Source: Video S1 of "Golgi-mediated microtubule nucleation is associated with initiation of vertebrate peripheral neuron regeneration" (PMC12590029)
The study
The authors cut the axons of adult rat dorsal root ganglion (DRG) sensory neurons by dissecting out the ganglia and dissociating them into single cells with enzymes and trituration. They then follow the cells in culture, looking at cell shape, the Golgi and microtubules.

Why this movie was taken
It is part of the basic description of untreated cells after this injury. A neuron on a laminin-coated dish expresses GFP-GPI, which labels cell membranes (greyscale, single panel). It was filmed by widefield timelapse microscopy with a 40x objective, and the images were deconvolved. Filming starts about 24 h after injury and runs to about 40 h. The printed clock counts minutes from the start of filming, 0 to 980 min; the methods give one image every 10 to 20 min, and the frame count suggests about 20 min. The scale bar is probably 20 µm, as in the matching figure.

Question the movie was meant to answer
What does the outline of an injured DRG neuron do during this period, and does anything change, when and where on the cell?

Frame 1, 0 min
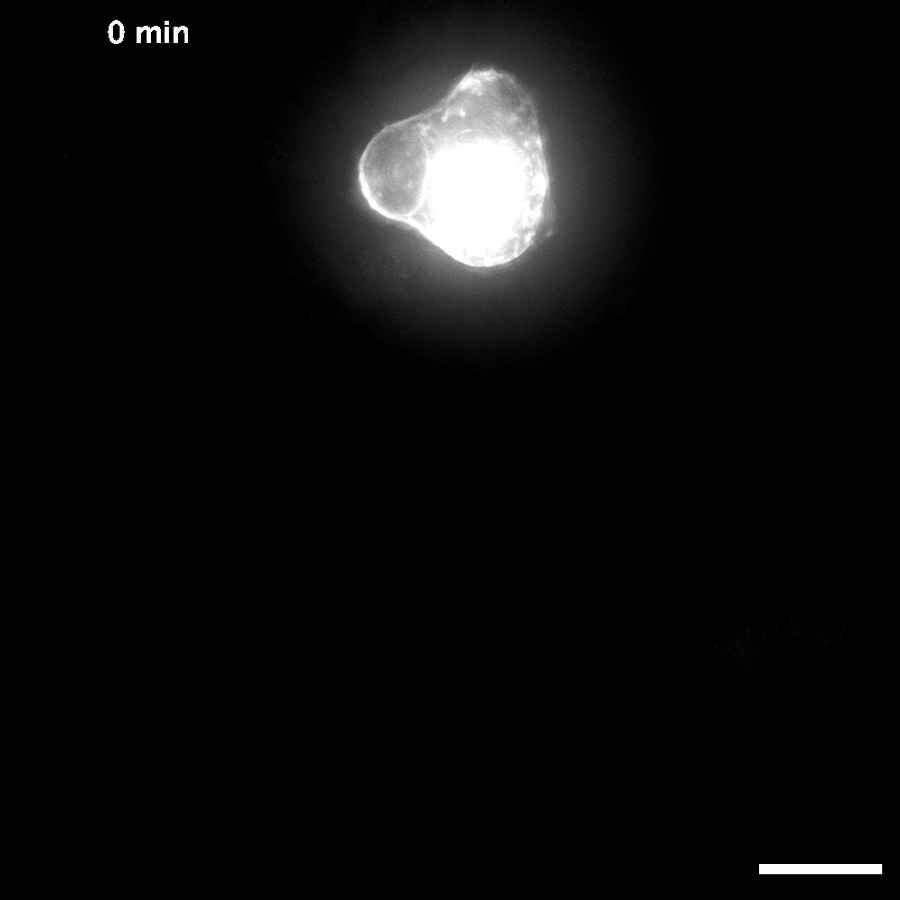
This adult DRG sensory neuron has lost its axon and, about 24 h later, has not visibly begun to replace it. In the ganglion, such a neuron is pseudounipolar: a rounded soma gives off one stem axon that splits into a peripheral and a central branch, with no dendrites. Dissociation strips that away, so the soma must rebuild an outline and choose where to grow. Laminin supports this by engaging integrins, which couple to actin at the cell edge, while microtubules and Golgi-derived vesicles would supply any new process.

GFP-GPI sits in the outer leaflet of the plasma membrane, so it traces the cell's surface. It also passes through the ER and Golgi, which probably contributes, along with the thickness of the soma, to the saturated centre; the Golgi cannot be located from this signal.

The soma is compact, roughly 30 µm across if the bar is 20 µm, with no neurite. Its outline is not a simple sphere: it tapers to a blunt lobe at one end and carries a rounded, dimmer, membrane-bounded compartment on its flank. That compartment could be a large bulge of the neuron or an adhering satellite glial cell. The edge is mostly smooth, with only small irregularities. The movie will test whether this outline stays fixed, and where it breaks symmetry.

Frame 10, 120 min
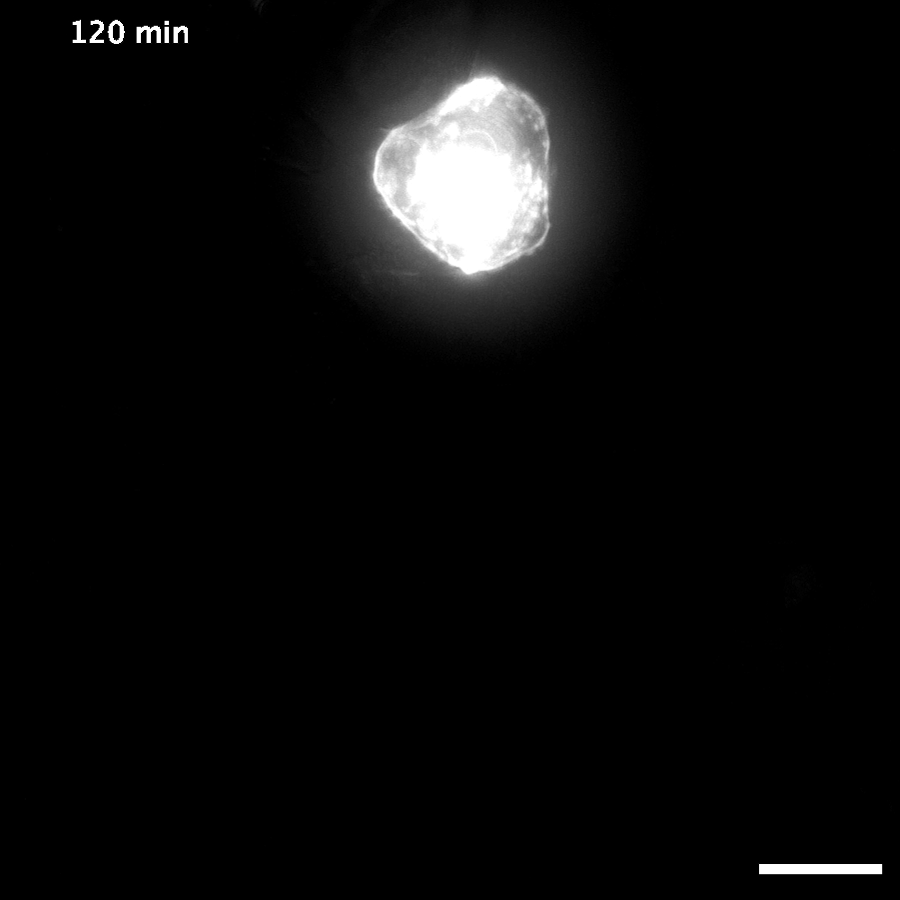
The neuron is remodelling its whole perimeter but has not yet committed to a growth site. A rounded, membrane-edged lobe swells on the lower flank opposite the dim compartment by 20 min; it pulls in slightly but is still there at 120 min. At 100 min the base of the soma puts out a second one, a thin-walled lobe about 6 µm wide, which by 120 min has withdrawn to a small point. Such smooth, dim lobes could be blebs, pushed out by pressure where the cortex weakens, or small lamellipodia driven by actin on laminin. The basal lobe's brief life suits a bleb, while the flank lobe's persistence suggests a more stable bulge or adhesion. Neither becomes a neurite in this interval. A fine straight strand about 5 µm long also stands off the tapered end from 20 min, possibly a filopodium or retraction fibre.

Meanwhile the dim compartment shrinks, and its inner boundary is lost by 120 min, leaving a more angular outline about 3 µm narrower. This favours a large bulge being drawn back into the soma, probably by actomyosin contraction, though its slow pace is unlike a classic bleb, and a glial cell being covered by the neuron remains possible.

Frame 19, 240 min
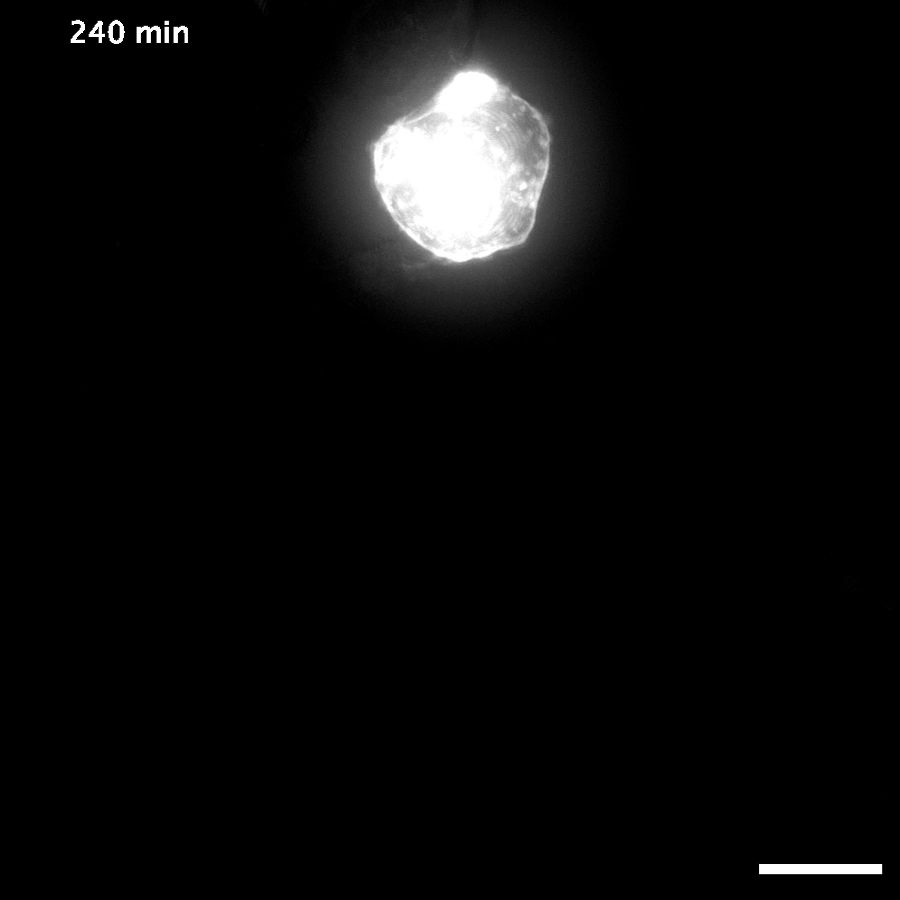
The neuron is still in its unpolarised state: it reshapes its cortex but starts no neurite in these two hours. The soma keeps nearly the same proportions, about 28 µm wide and 32 µm long, and its perimeter moves by only a few micrometres. The small point at the base blunts, and the flank above the lower corner bulges outward while the corner itself, where the flank lobe formed, draws in by about 1 to 2 µm but stays set off by a shallow indentation. This would fit cortical tension balancing weak, scattered protrusion, with no site yet winning enough actin and microtubule support to extend; the corner may persist because membrane is held by adhesion there.

The clearest local change is at the tapered end, where the broad bright lobe becomes, from about 200 min, a rounded knob roughly 9 µm wide, set off by a shallow neck. It could be thick or folded membrane gathered there, a remnant of the original stem axon, or adhering material; saturation hides its interior. Bright puncta in the thinner rim of the soma are probably GPI-rich vesicles or surface folds, but they cannot be followed between images.

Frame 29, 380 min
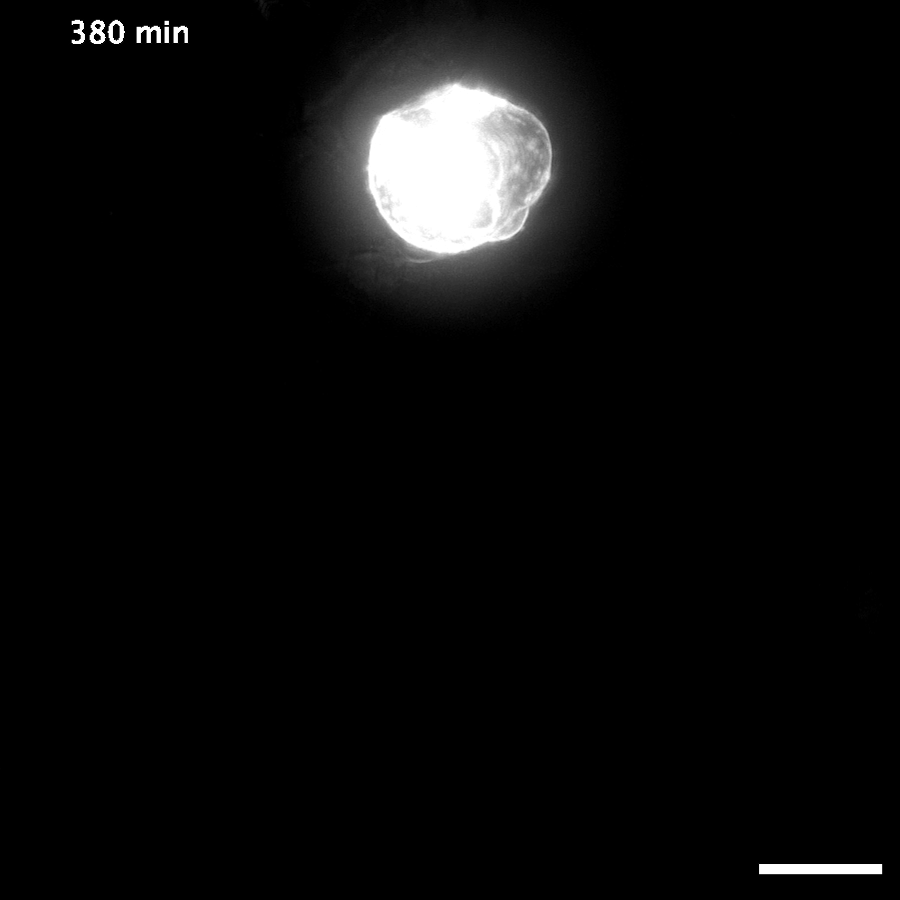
The neuron still starts no neurite; it absorbs its tapered end and becomes rounder. The knob persists at 280 min, then by 320 min sinks into a low apex without a neck. The soma shortens along that axis from about 31 to 27 µm while widening slightly, as expected if cortical tension pulls it toward a sphere. This weakens the idea that the knob was loose adhering material, and if it was a stem-axon remnant, the cell is not using it to regrow.

The long-lived lower corner of the dim flank then becomes a distinct lobe. Its shallow indentation deepens from about 340 min, and by 380 min a cleft divides this small lobe, about 5 µm wide, from the larger dim lobe, with a bright membrane line along their inner side. Local cortical contraction between softer bulges could do this, as could overlapping membrane folds or an adhering glial cell. The saturated area also reaches the opposite margin, suggesting a thicker soma or more GFP-GPI there, though a focus shift could contribute.

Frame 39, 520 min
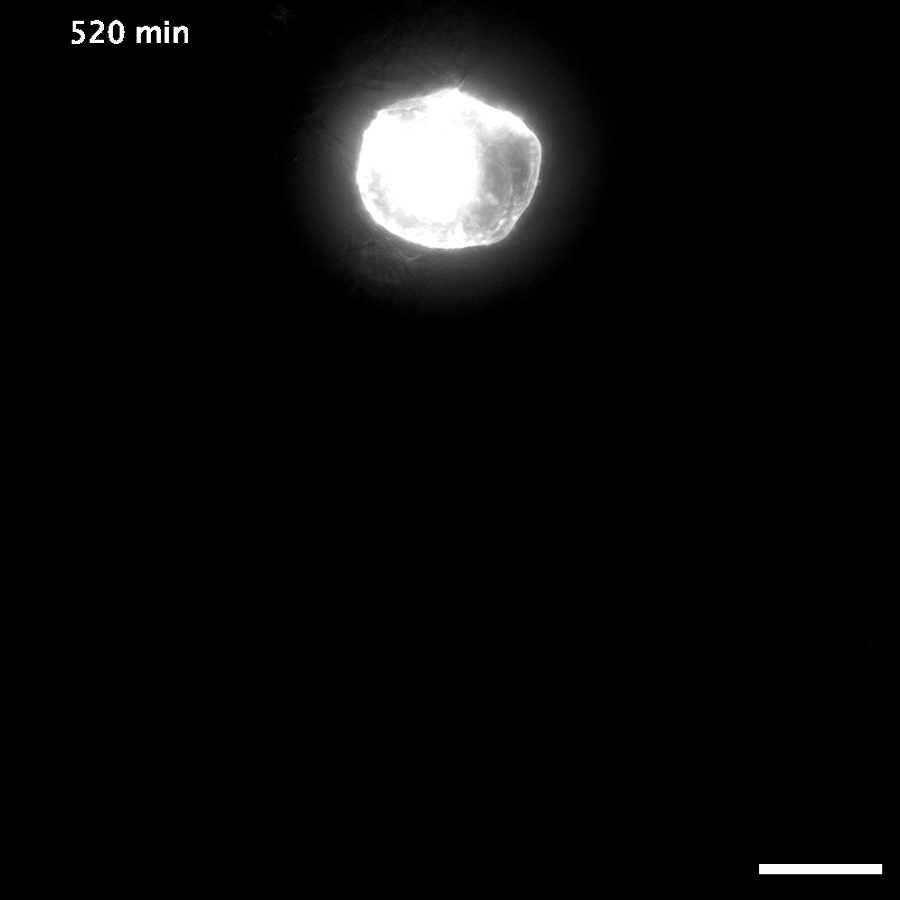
The neuron, now about 33 h after injury, still explores its perimeter without starting a neurite. It loses the cleft on its dim flank first: by 420 min the small basal lobe and most of the inner membrane line are gone, and one continuous edge encloses the flank. Such quick merging favours soft bulges or folds of the neuron's own surface over a separate glial cell, though it does not exclude one.

From about 480 min the flank straightens between two blunt corners, the lower one where the small lobe had been. Cortical tension pulling membrane taut between points of stronger support, perhaps adhesions to laminin, could produce this. The soma remains about 30 by 26 µm, so this is local remodelling, not spreading.

The low apex sharpens, and short hair-like lines leave it at 480 and 520 min. A similar strand stood there from the first hours, so the tip may be a lasting attachment point drawn out by retraction fibres rather than a fresh filopodium. A dim arc persists just outside the base, perhaps thin membrane on the substrate. The saturated area has retreated from the margin opposite the dim flank, weakening my earlier suggestion of lasting thickening there.

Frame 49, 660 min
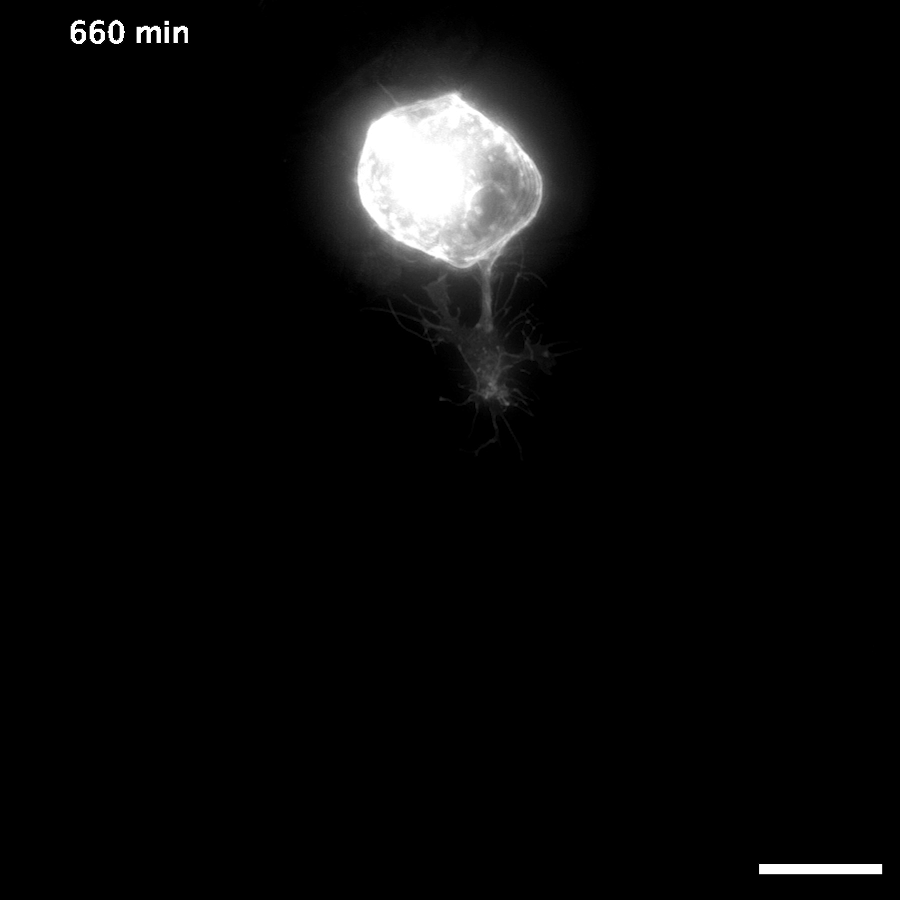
The neuron breaks symmetry, about 33 to 34 h after injury, and begins a neurite from a single site. At 540 min a short spike leaves the upper flank and the lower corner sharpens; by 560 min the spike is gone and fine processes stand at that lower corner, where flank meets base. A small flat growth cone is there by 580 min and spreads with radiating filopodia by 600 min. The long wait without a neurite followed by a fast start suggests a threshold, probably when local actin protrusion and adhesion to laminin are joined by microtubules and membrane delivery.

The growth cone's front advances from roughly 10 to 23 µm off the soma between 600 and 640 min, near 20 µm/h, then pauses and spreads sideways into lobes by 660 min. Behind it the neurite narrows to a smoother shaft about 2 µm wide and 11 µm long, consistent with the consolidation stage known from other neurons, when membrane subsides around bundled microtubules [PMC10913830]. The soma tapers toward the shaft, as traction could cause.

The apex and its hair-like line did not predict where growth would start; the site lies far from them, at the corner that had stayed set off for most of the movie. A thin spike also stands on the soma's opposite shoulder from 580 min but forms no growth cone, so filopodia alone do not commit a site.

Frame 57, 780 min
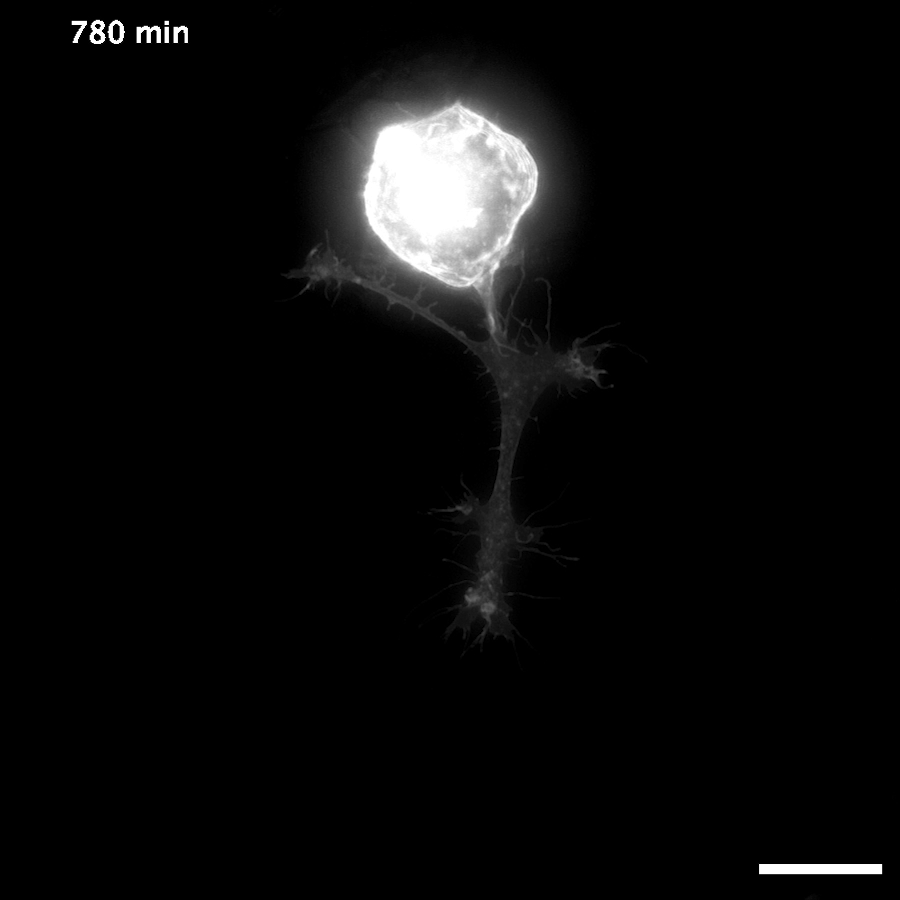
The neuron turns its single outgrowth into a branched arbor, still with one stem leaving the soma. The leading growth cone advances about 37 µm in two hours, near 18 µm/h, and the zone behind it narrows into a shaft. This probably reflects actin-driven advance on laminin with microtubules consolidating the wake.

The two proximal branches arise differently. A side lobe of the original growth cone stays behind as the main front moves on, fans out by 720 min, then narrows from 740 min into a roughly 33 µm branch with its own growth cone: a split growth cone. The opposite lobe is lost by 700 min; a new bud appears on the shaft by 720 min and spreads from 740 min, consistent with interstitial branching. Microtubule entry may decide which lobes survive.

The soma's base shifts about 3 µm toward the branch point, shortening the stem, as traction could cause. The single stem recalls pseudounipolar form, but three competing growth cones are not yet that architecture.

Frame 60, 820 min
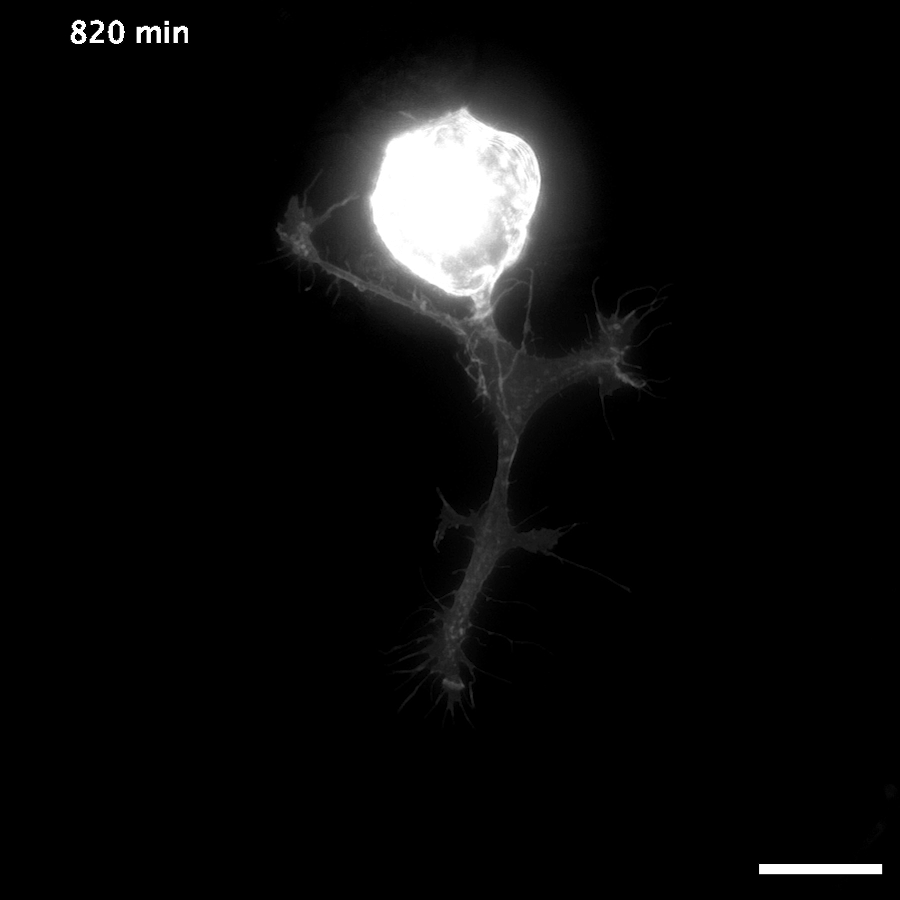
The neuron keeps all three growth cones advancing while its leading shaft starts sprouting further back, so competition has not yet eliminated any branch. The leading cone moves roughly 13 µm in 40 min, near 20 µm/h, veering slightly and changing from a broad fan to a narrower, filopodia-rich tip. The two proximal cones gain only about 8 µm, perhaps because they receive fewer microtubules or less membrane.

About 25 µm behind the leading tip, the shaft carries two flat, opposed patches by 820 min. They form where lateral protrusions were already present at 780 min, although only one side is spread at 800 min, so the site probably keeps active actin while individual lamellae come and go. In other sensory neurons a side filopodium matures into a branch only if a microtubule enters it [PMC8899016]; either patch could become a branch or be withdrawn.

The branch nearest the soma straightens from a curve and its junction moves closer to the soma, while the stem shortens from about 8 to 4 µm. Tension along the branches would explain this. Fine strands over the junction may be filopodia, retraction fibres or membrane folds.

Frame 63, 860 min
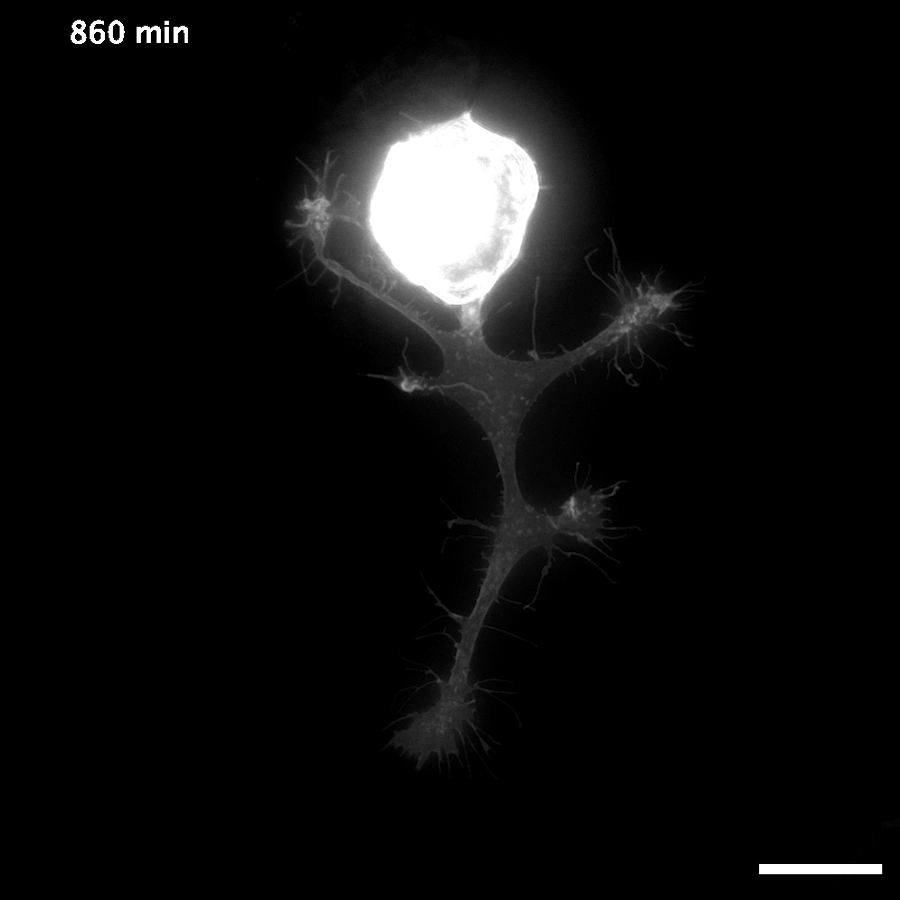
The neuron enlarges one of its shaft sprouts more than the other. Of the two opposed patches behind the leading growth cone, both are still spread at 840 min. By 860 min one has become a fan-shaped growth cone on a widening base, while the other is reduced to thin filopodia. The shaft bows toward the larger sprout, as traction would cause. This supports interstitial branching, probably because microtubules and membrane stabilise one side, though neither is visible here; as the smaller patch has already come and gone once, its reduction need not be final.

The leading cone spreads with little advance until 840 min, then moves several micrometres while veering and broadening. The proximal cone farther from the soma extends about 8 µm and its wake narrows into a shaft. The cone beside the soma turns along it and compacts without clear lengthening.

The main junction flattens into a broad web. A fresh lamellar sprout emerges from it by 840 min, then contracts to a small, filopodia-bearing tip. Most of the strands there at 820 min have gone, so they were probably transient ruffles or filopodia.

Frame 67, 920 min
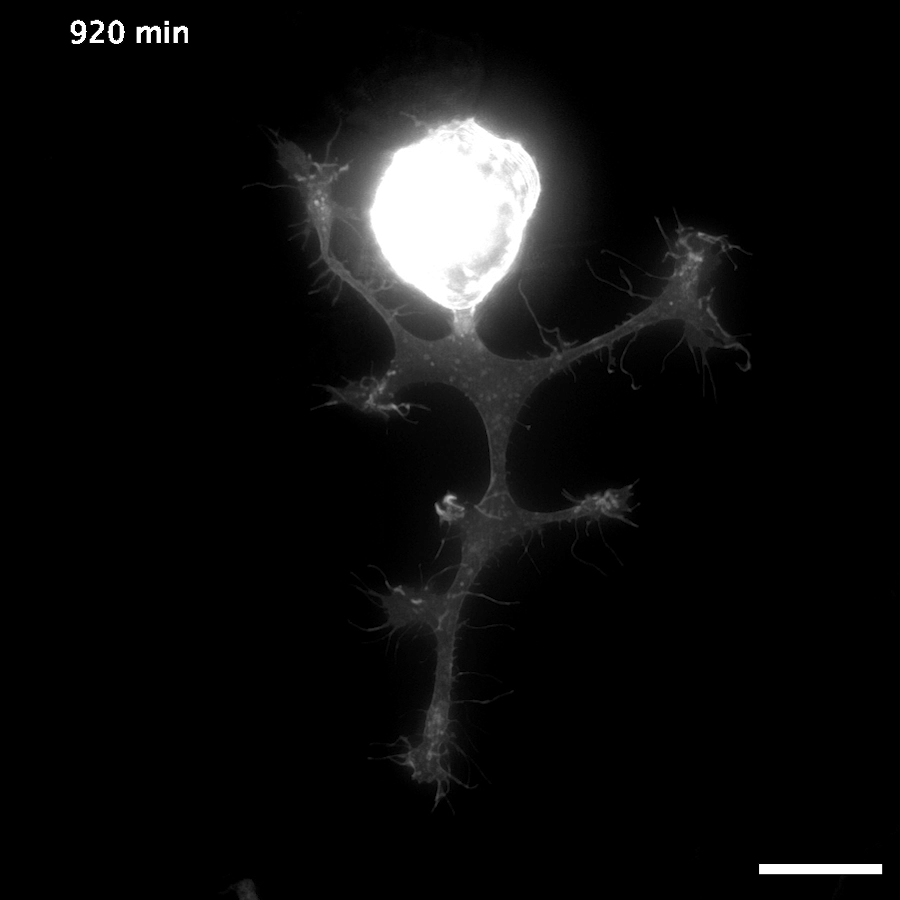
The neuron now elaborates its arbor more than it lengthens it, and its growth cones behave independently. The leading cone gains only about 4 to 5 µm in the hour and collapses from a fan to a narrow, filopodial tip. Meanwhile, about 30 µm behind it, a shaft site bearing only thin protrusions at 860 min spreads a flat lamella by 900 min. Membrane and cytoskeletal supply may now be shared among more tips.

The proximal cone farther from the soma advances about 12 µm, then divides into two lobes by 920 min: a second tip split. The cone beside the soma stalls until 900 min, then extends a flat tip along it. The junction sprout recovers into a growth cone as the web widens behind it.

The larger shaft sprout narrows at its base, consistent with consolidation. The patch opposite it respreads at 880 min, then contracts into a bright, curled knob by 920 min, probably ruffled or folded membrane.

